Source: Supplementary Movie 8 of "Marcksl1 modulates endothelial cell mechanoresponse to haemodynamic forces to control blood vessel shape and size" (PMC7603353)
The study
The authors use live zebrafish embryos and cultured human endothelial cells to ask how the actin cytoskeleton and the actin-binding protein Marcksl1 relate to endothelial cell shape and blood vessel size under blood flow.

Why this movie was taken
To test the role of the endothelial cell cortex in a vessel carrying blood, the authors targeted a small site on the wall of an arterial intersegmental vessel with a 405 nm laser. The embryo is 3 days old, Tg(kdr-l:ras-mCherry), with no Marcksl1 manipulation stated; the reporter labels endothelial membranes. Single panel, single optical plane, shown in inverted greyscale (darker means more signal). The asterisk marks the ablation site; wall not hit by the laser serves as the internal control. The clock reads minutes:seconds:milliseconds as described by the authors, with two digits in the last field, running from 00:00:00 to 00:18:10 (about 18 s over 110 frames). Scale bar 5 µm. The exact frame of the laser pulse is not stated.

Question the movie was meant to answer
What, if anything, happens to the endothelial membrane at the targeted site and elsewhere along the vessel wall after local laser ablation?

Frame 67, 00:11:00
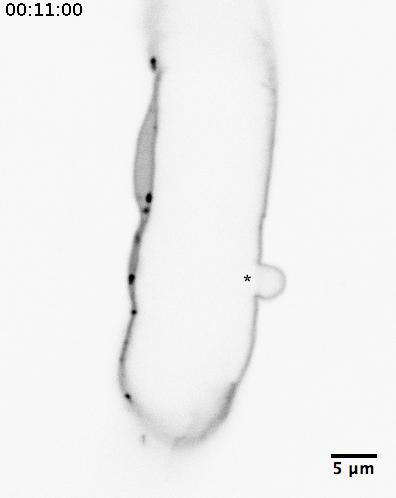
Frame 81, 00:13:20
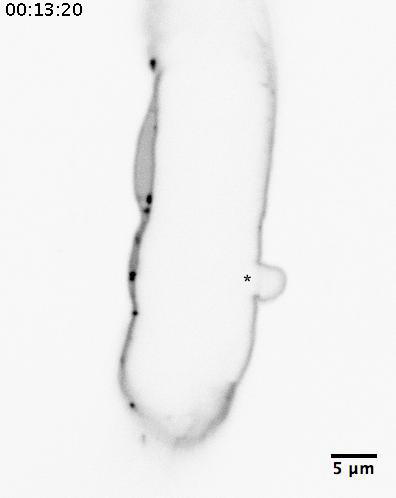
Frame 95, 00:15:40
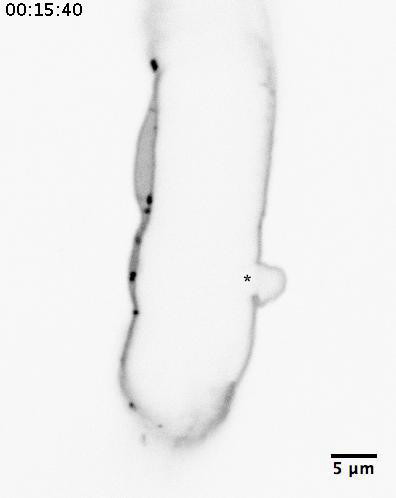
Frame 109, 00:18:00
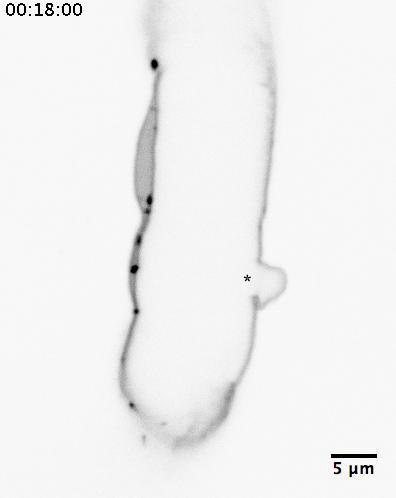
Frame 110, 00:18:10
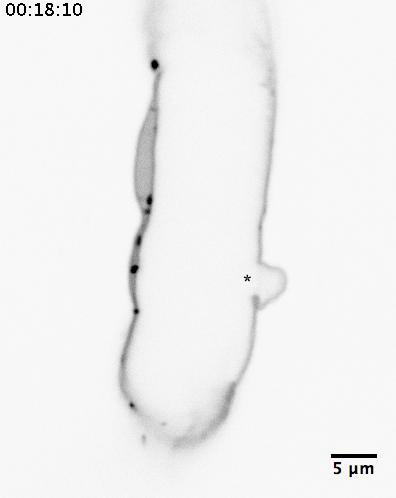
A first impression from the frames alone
The bulge changes from an inflated dome to a one-sided, pinched fold after its tip stops. Frames: the outline is smoothly round until about frame 67. The tip then stays near 3.1 µm, while the lower flank slides past the rim and both flanks lose their outward curve by frames 95-110. The upper rim does not fold over. Inference: outward inflation and later shape change look like two mechanical phases. In the second, membrane may keep arriving while the net outward push has fallen, so the surface goes slack. Alternatively, tissue blocks the tip and the lower side peels into a softer space. Flow drag could bias the direction, but flow was not imaged and the movie does not state its orientation. Established: a uniformly tense membrane under uniform pressure should stay rounded.

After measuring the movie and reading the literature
Laser-made vessel bulge stops outward, keeps spreading downward
In one filmed fish blood vessel, the bulge made by a laser stops pushing outward at about 3 micrometres after some 5 seconds, while its lower edge keeps creeping down over the wall at the speed it already had, making a fold on that side only.

What is untested comes first. No tissue, matrix, plasma or volume was imaged, and only one ablation bleb is available (1 of 1), so what causes its shape cannot be settled here.

A laser pulse on one side of a blood-carrying vessel makes the wall bulge outward. The first reader saw a round dome become a one-sided pinched fold after its tip stopped, and read this as inflation followed by slackening.

The shape change is real. The tip advances at about 0.45 µm/s, then stops sharply at frame 62-63 and stays near 2.9 µm. The upper flank becomes concave from about frame 70; the lower becomes straight by about frame 95. A darker, doubled-looking lip forms at the lower rim only.

The stated order is wrong. The lower edge descends at about 0.2 µm/s both before and after the tip stops, and a break at the stall barely improves the fit. One movement stops while another carries on.

Whether the membrane goes slack is open. The section does not deflate: area and outline both grow. On the open face their ratio is nearly constant, which I first took as evidence against slack. Counting the estimated fold, area over outline squared falls from about 0.14 to 0.115 at every threshold tried. That speaks against my first reading and for the slack account. The rim is also nearly fixed after the stall, so peeling at the neck is not seen; the edge passes over the rim.

I still slightly favour a tip stopped by surrounding tissue with continued spreading below, because the stop is abrupt while the edge speed does not change. A rounded tip is a point against it. The rival, falling outward push, gains from a 4% narrowing of the vessel that begins about two seconds after ablation, although the paper calls the surrounding membranes unperturbed. That narrowing is gradual, and slow z movement is not excluded.

The clock misleads: it carries at 60, and Fig. 7a matches only 0.1 s per frame. The film lasts about 11 s.

The paper reports the bleb (18 of 35 vessels) and shows it to 8 s, but describes neither tip stop nor fold; the supplements searched add nothing on it. No other movie can test it. Growth to a plateau within 10-20 s is known in isolated cells (PMC5709380). What remains new is one in vivo example of one-sided spreading past a stopped tip.

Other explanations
A. Falling outward push with arriving membrane going slack (about 30%; raised after). For: flanks turn straight or concave; outline outgrows area by about 18% when the fold is counted; the vessel narrows 3.8%, compatible with falling pressure, leak or contraction. Against: area still grows about 0.26 µm²/s after the stall; narrowing is gradual and starts long before the abrupt stall; lower-edge speed does not change. A concave section alone does not prove slack, since out-of-plane curvature or uneven outside contact can make it (inference).
B. Three-dimensional growth, rotation or z shift through one plane (about 15%). For: no volume; left-side texture drifts 1-2 px. Against: cell-body area and wall width are nearly steady; the change is local and continuous.
C. Secondary bleb or early cortex reassembly (about 5%). Known in Marcksl1 blebs over minutes; actin not imaged here.
D. Drag by blood flow (about 3%). Flow not imaged, orientation not stated. If dorsal is up, arterial flow runs upward, against the fold (inference).
E. Display, compression or bleaching artefact (about 2%). Tip and edge results hold at three thresholds.

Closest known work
PMC5709380 (opened in passages) is the nearest outside paper: blebs in model and experiment grow by progressive membrane-cortex detachment, the neck widens and a steady size is reached in about 10-20 s. Same: timescale and plateau. Differs: suspension cells with no tissue around them; here the rim is nearly fixed after the stall and the lower edge passes over it. New: only that one-sided continued spreading past a stopped tip, in 1 of 1 bleb in vivo.
PMC7603353 (source, opened in passages): same bleb; reports formation and expansion, and changing shapes of Marcksl1 blebs, not the tip stop or the fold.
PMC9944300 (opened; my search words matched only its references, otherwise abstract): model of pressure-driven endothelial inverse blebs.
PMC12699424 (opened, short text without a match): bleb expansion and linker proteins.
PMC4632591 (abstract only): bleb retraction.

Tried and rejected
The claim that no slack accumulates was withdrawn: it held only while the fold was excluded (a check against). Peeling at the neck as the late mechanism was dropped, as the rim hardly moves. Minimum-cost outline tracing cut corners at the fold. First upper-flank curvature was contaminated by the wall column and recomputed from y>=262. Pre-ablation silhouette area was asterisk noise. A heartbeat to calibrate the clock: sharp periods of 2, 3 and 6 frames, probably encoding or acquisition, and a wobble near 9 frames could not be assigned. Movies 5, 6 and 9: Movie 6 blebs bend, elongate and bud, but under Marcksl1 overexpression at 6 s per frame.

